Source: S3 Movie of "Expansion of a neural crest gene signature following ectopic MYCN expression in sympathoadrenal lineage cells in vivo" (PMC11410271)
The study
The authors express human EGFP-MYCN, or EGFP alone as control, in cells of the sympathoadrenal lineage of zebrafish using the dbh promoter, and ask how MYCN affects the differentiation of these neural crest-derived cells.

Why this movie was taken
It is a control for the live imaging. An anaesthetised dbh:EGFP; sox10:mRFP larva, embedded in agarose at 28°C, was filmed by confocal microscopy from about 70 to 118 hours post fertilization. The view is one merged panel, cropped from a larger movie to the developing superior cervical ganglion. Green: EGFP, sympathoadrenal lineage cells. Magenta: membrane-bound mRFP, reporter for the neural crest gene sox10. Yellow: software-made channel marking pixels where both signals exceed a threshold. The printed clock runs from 0 to about 47 h 13 min over 74 frames (about 39 min apart if evenly spaced). No scale bar; the methods describe crops of 60 µm per side.

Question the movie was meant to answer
In control larvae, is the sox10 reporter present in the EGFP-positive cells of this ganglion, and does its signal change over time?

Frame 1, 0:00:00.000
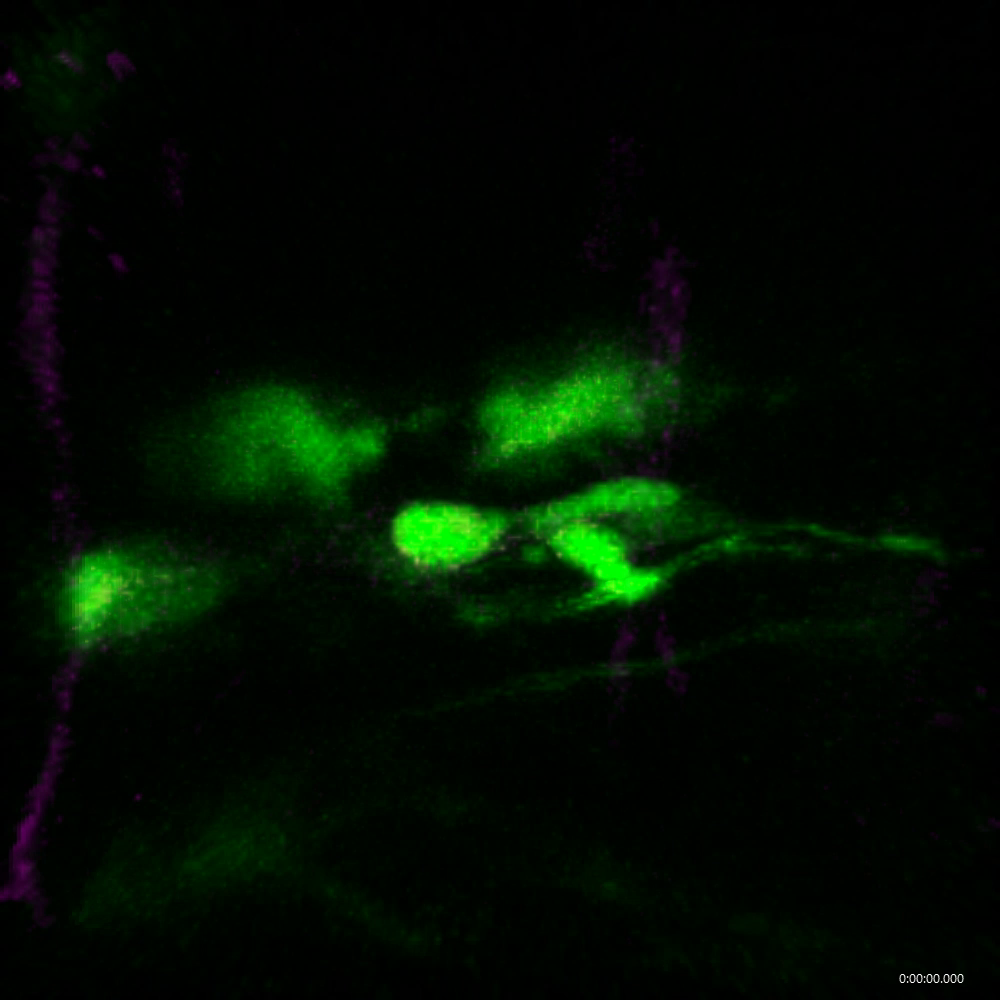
The superior cervical ganglion is the most anterior sympathetic ganglion; in zebrafish it starts to form at about 36 hpf and its cells switch on dbh from about 48 hpf (PMC3675015). The dbh promoter normally drives dopamine β-hydroxylase, which makes noradrenaline, so EGFP marks cells already committed to the sympathoadrenal lineage. In other work, Sox10 keeps migrating crest multipotent and holds back neuronal differentiation (PMC6477091), so future neurons shut it down while glia keep it. The membrane mRFP reports sox10 promoter activity, but being a stable protein it may outlast it. With EGFP alone and no MYCN, this larva should show how the reporter normally behaves as these cells mature.

At about 70 hpf, the ganglion is a small, loose group of roughly half a dozen EGFP-positive cells, with somata near 8 µm across. Some already look neuronal: a tapered soma and its neighbours bear short processes, and a thin, axon-like neurite runs well beyond the group. A fainter fibre passes below them. sox10:mRFP is strongest in two narrow strands crossing the row, probably glia along nerves, and a fainter band links them along the row. The EGFP cells differ: software overlap marks roughly two-fifths of the round soma, a quarter of the cell beside one strand, under a tenth of one upper cell and the strongest neuron's pair, and none of the other upper cell. Some cells therefore seem to keep sox10 reporter, although glial membrane wrapped along the row could add to it.

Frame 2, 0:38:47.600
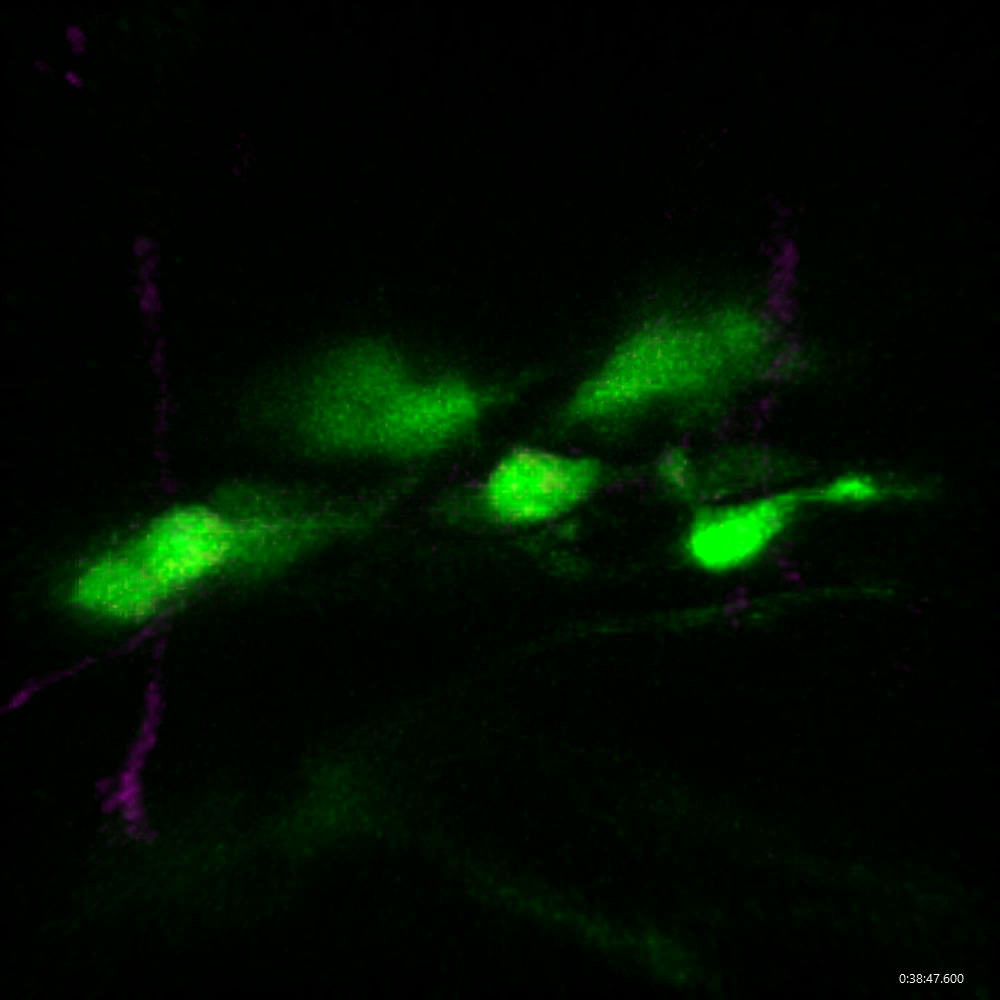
The sympathoadrenal cells reshape while the ganglion as a whole shifts. The glia-like sox10 strands and the somata move together by about 11 µm, so most of this displacement is probably larval growth or drift rather than migration. The most strongly EGFP-positive neuron changes most: its angular soma becomes a compact oval, and its neurite now leaves through a tapered base and carries a swelling, perhaps a varicosity or packed cytoplasm. Its full length can't be compared because the shift carries its far end toward the edge. The elongated neighbour has largely faded, more likely by leaving the imaged depth than by losing EGFP.

A second cell now lies against the cell beside the strand; it probably came into view, as no division is seen. A fine process points from this pair toward the ganglion.

Software overlap marks about a fifth of this pair and of the round soma, where it had covered twice as much, and is nearly lost from the upper cell and the strongest neuron. mRFP partly rings the round soma, as its own membrane or a glial wrap would. One 39-minute step is too short to infer sox10 shutdown, especially with depth changing.

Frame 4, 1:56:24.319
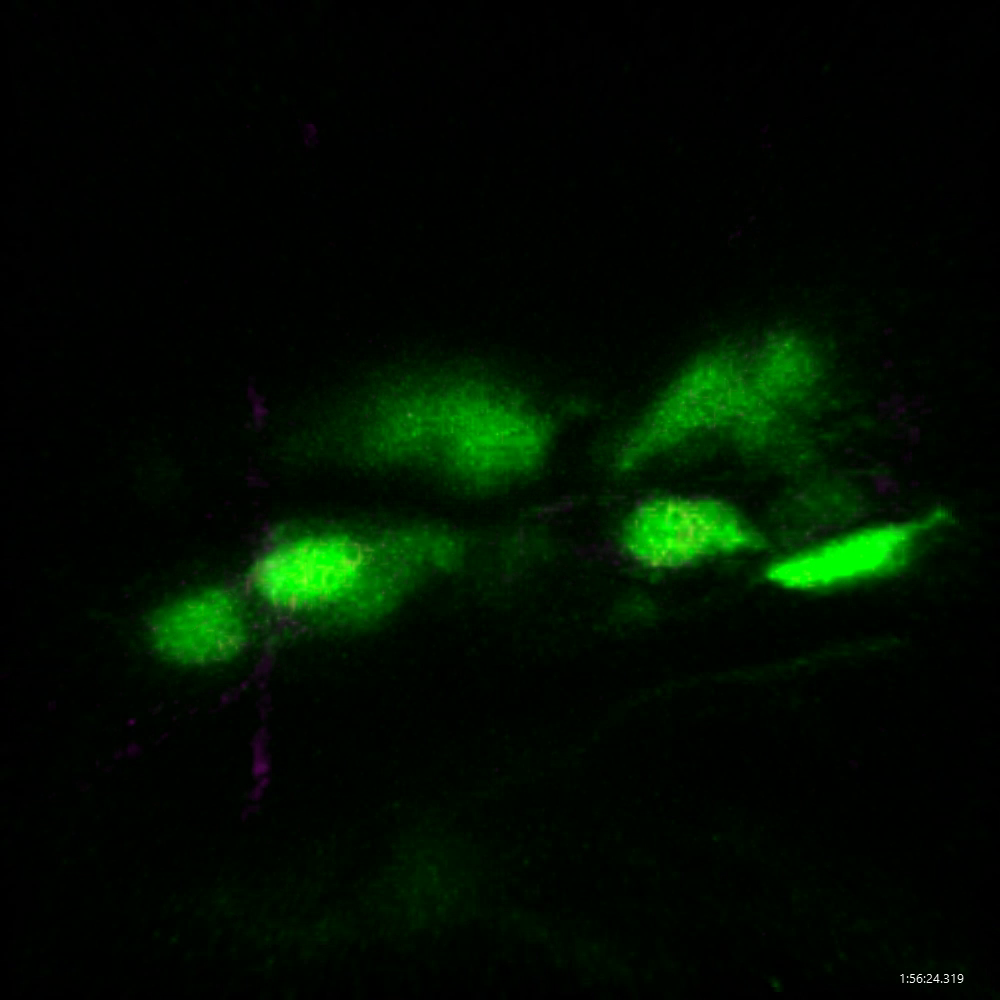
The sympathoadrenal cells keep changing shape and spacing while remaining a loose group. The strongest neuron draws out from a compact oval, through an angular intermediate, into a narrow spindle, probably by cytoskeletal remodelling, though rotation in depth could contribute. Only a short tip of its neurite remains visible; because the larva is still shifting, this can't be called retraction. The round soma narrows into a point facing that neuron, and the two end up closer together, perhaps beginning contact.

The pair beside the glia-like strand separates, leaving a gap containing sox10:mRFP-positive material. Unequal displacement of the two cells suggests real local rearrangement on top of drift, possibly glial membrane lying between them. The upper cell nearest the other strand now looks two-lobed and may be two cells.

Overlap holds at about a quarter of the round soma and of the brighter cell of the pair, is almost absent from the outer cell, and remains essentially absent from the strongest neuron, so cells of this one lineage differ in reporter. The strands dim in this view, but in the wider companion view the same nerves keep their mRFP, so their fading here comes from the depth of the crop rather than from loss of sox10 glia.

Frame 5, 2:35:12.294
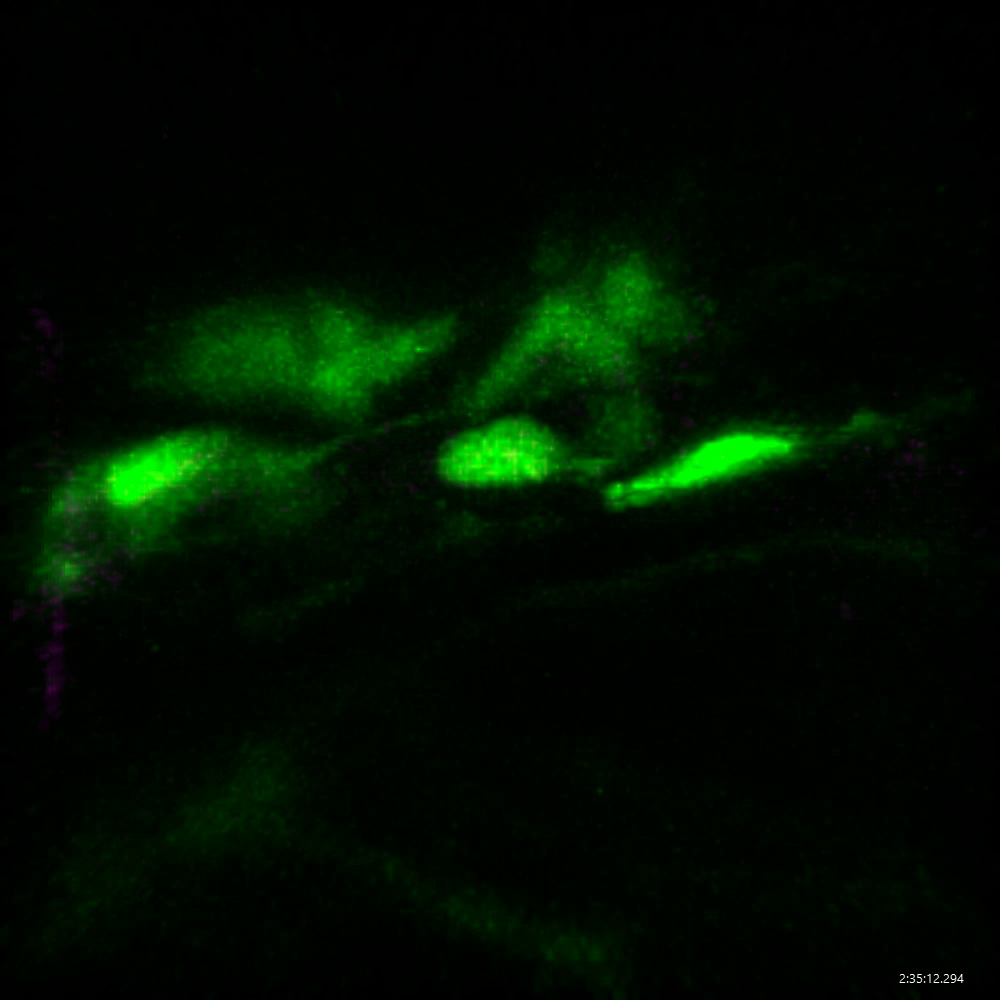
The sympathoadrenal cells are becoming more neuron-like, with processes now more distinct than their somata's rounding or tapering. The round soma's blunt point has become a fine process reaching toward the strongest neuron, whose facing end is now split into small tips. This strengthens the idea of approaching contact, although no junction is resolved. That neuron is a longer spindle, and its swollen neurite is visible again, so its earlier disappearance was probably displacement or depth rather than retraction.

A thin fibre now links the region of the strand-side pair with the ganglion's centre, and the upper cell nearest that pair tapers into a point. New growth is possible, but a changed depth could also have revealed them. The larva keeps shifting tailward by about 8 µm; the ganglion appears displaced the other way only because the view was re-centred, which also puts the pair's outer cell at the edge.

Overlap falls by about half in both cells that carried it, to roughly a tenth of the round soma and of the pair's brighter cell, and stays absent from the strongest neuron. mRFP along the row weakens as well, so this could be loss of glial membrane from the imaged depth as easily as sox10 shutdown.

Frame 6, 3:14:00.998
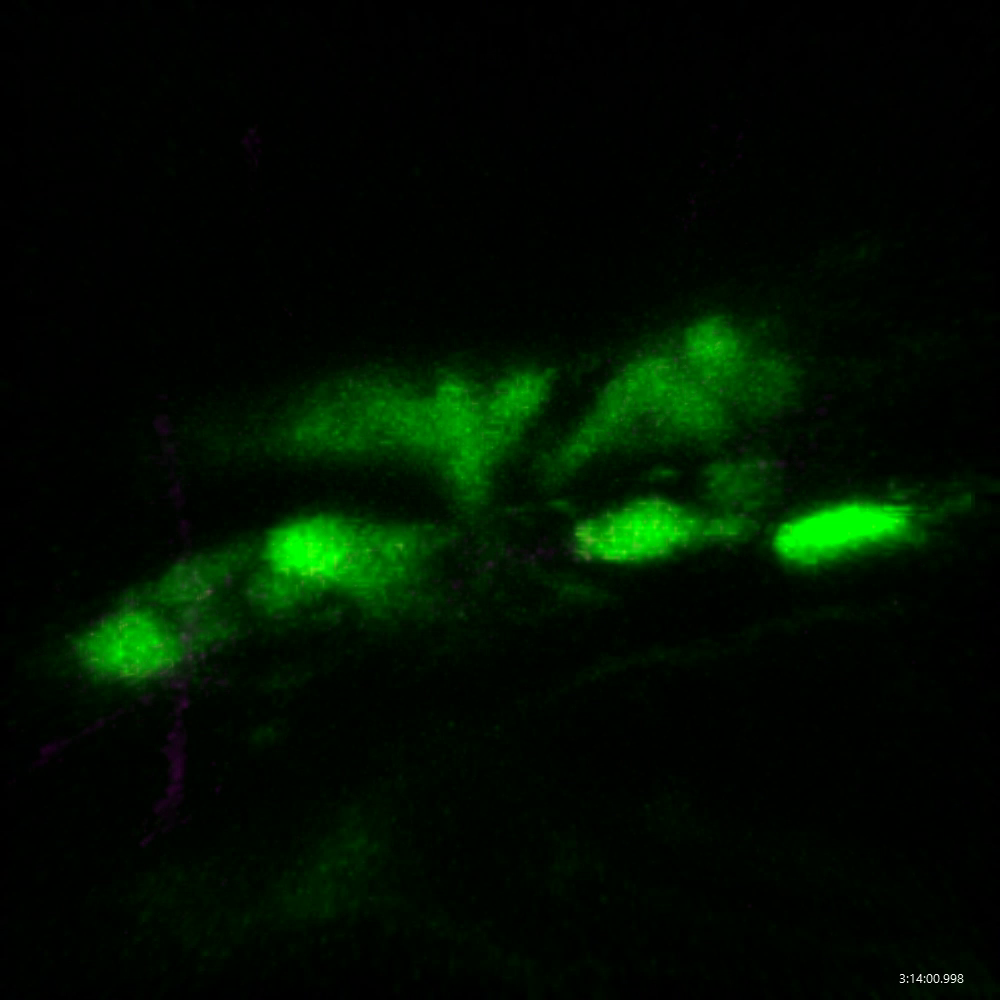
The sympathoadrenal cells go on remodelling while the larva shifts about another 11 µm tailward, carrying the whole ganglion with it. The strongest neuron shortens from a spindle to a blunt rod, losing the split tips that faced the round soma. Switching between compact and drawn-out forms suggests reversible shape change, or tilt, rather than steady elongation. The round soma keeps its process at about the same length, so evidence for approaching contact weakens.

The pair's outer cell is back beyond the glia-like strand, confirming that displacement had hidden it. Dimmer EGFP bodies beside the pair's brighter cell suggest more cells here than two. The upper cell nearest them now looks forked, with a blunt projection toward the row below; it could be one branching cell or two overlapping. Most of the fine fibre is lost, probably out of the imaged depth.

Software overlap is now at its lowest so far, about 7% of the round soma and 5% of the strand-side cell, and remains absent from the strongest neuron. mRFP in these cells has dropped to about a third or less of its starting level while their EGFP stays high. The fall fits fading sox10 reporter, but glial mRFP in the view drops too, so it isn't specific to these cells.

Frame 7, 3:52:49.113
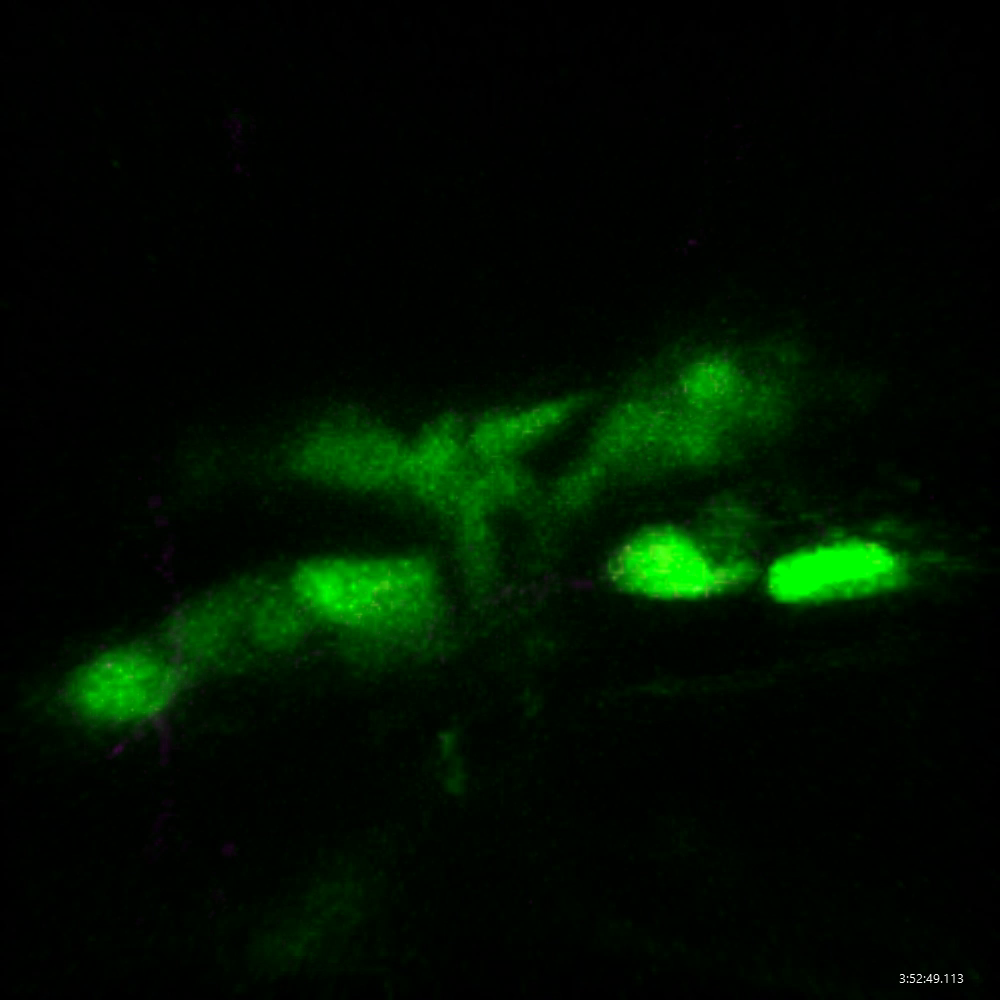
The round soma appears to be moving toward the strongest neuron while its process tip stays close to that neuron. The space between the two somata narrows and the process becomes shorter and thicker, so the cell body may be advancing along its own process. A tilt or focus change could look similar, especially as this soma also appears fuller and brighter in EGFP. The tip nearly reaches the neuron, but a dark gap remains, so contact is still unproven.

Above them, the forked cell's arms are more distinct: one tapers to a point toward the neighbouring upper cell, another reaches down toward the row. A faint seam near their base favours overlapping cells over one branching neuron. Dim bodies now bridge the strand-side cells as a chain.

Software overlap in the round soma gathers along the edge facing away from the neuron, as membrane mRFP might, although sox10-positive material close by could contribute. The strongest neuron still lacks overlap, and the strands are fainter, so no shutdown can be inferred.

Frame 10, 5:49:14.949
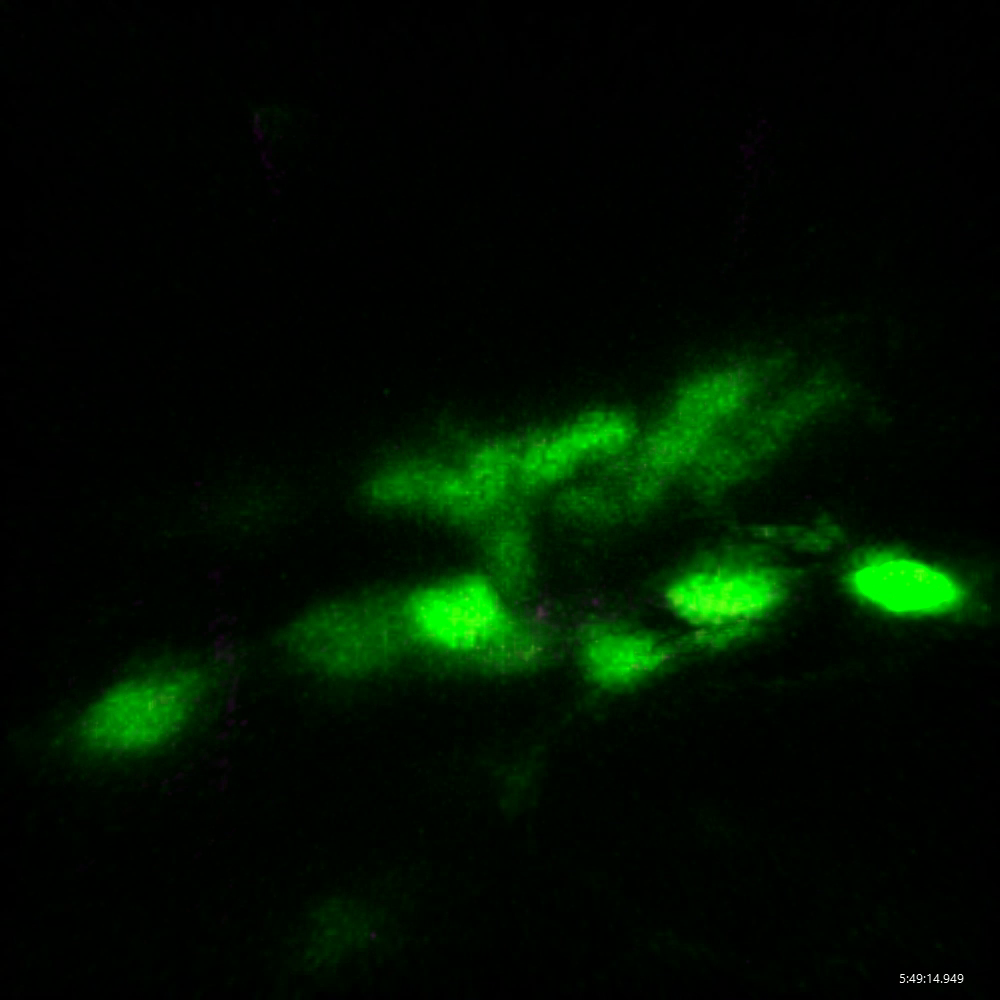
The ganglion begins to condense toward its centre. The brighter strand-side cell leaves its outer partner and travels several micrometres toward the round soma, more than the larva's own shift of 2–3 µm, and the gap to the outer cell opens from about 23 to 31 µm. The outer cell moves only with the larva, so this looks like real migration or pulling within the chain.

A further sympathoadrenal cell joins the visible row, between the strand-side cell and the round soma. A thin EGFP-positive streak appears first, then beaded fragments with a small body, and finally a full angular soma with one process passing beneath the round soma and a fainter one pointing away from the ganglion. Process-before-soma order suggests a cell moving or tilting into the imaged depth, perhaps by migration; new dbh activation is less likely, and no division is seen.

The round soma has absorbed its pointed process and become oval, widening the gap to the strongest neuron, so my suggested approach toward contact did not continue. That neuron shortens into a lens.

Overlap persists in about a fifth of the round soma, recovers to about a tenth of the strand-side cell, and is sparse in the newcomer and the strongest neuron. A sox10-positive patch lies between the central cells, so glial membrane could contribute.

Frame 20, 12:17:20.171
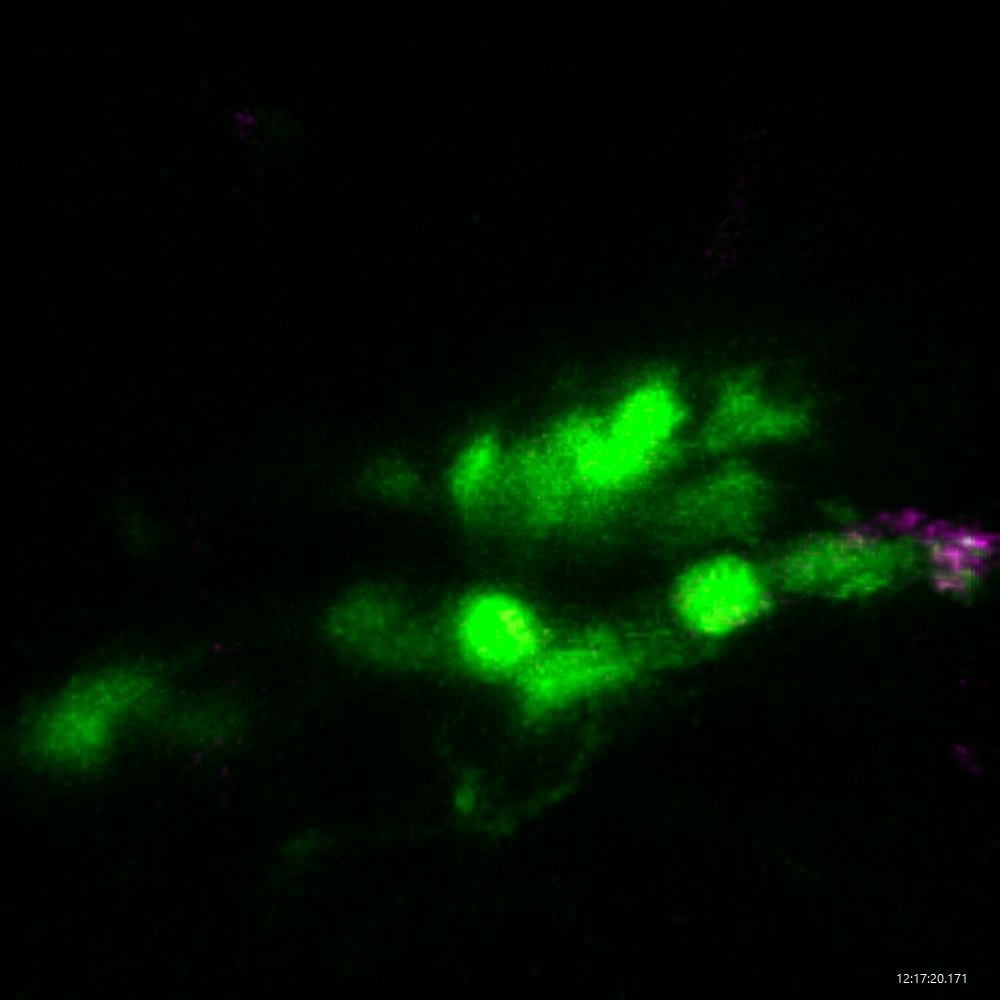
The ganglion tightens while losing its strongest neuron from view. That neuron sends a process toward the upper cells by 7:45, shrinks by almost half at 8:24 and is gone at 9:03, from the wider companion view too, so simple displacement out of this crop does not explain it. As it goes, faint fragments are left in its place and a dimmer soma appears where its process had pointed. It may have died, or moved its body along that process.

The round soma and the brighter strand-side cell become nearly spherical, while the newcomer settles against the latter and trails fibres toward the former. Rounding could precede division, but none is seen. The forked cell's downward arm is lost, and the upper cells pack into a brighter cluster. Below the row, a fine beaded process appears, briefly ends in a bulb, then looks looped, perhaps an exploring neurite.

Intense sox10:mRFP, absent at 10:59, hugs the strand-side cell at 11:38; by 12:17 it lies about 50 µm farther along the row, beside a dimmer EGFP body on the lost neuron's side. Such speed means moving sox10-positive cells or processes, one or several, rather than new reporter synthesis. Overlap in the two round somata reaches about a fifth of each by 10:59 and is somewhat lower by 12:17, with no lasting change.

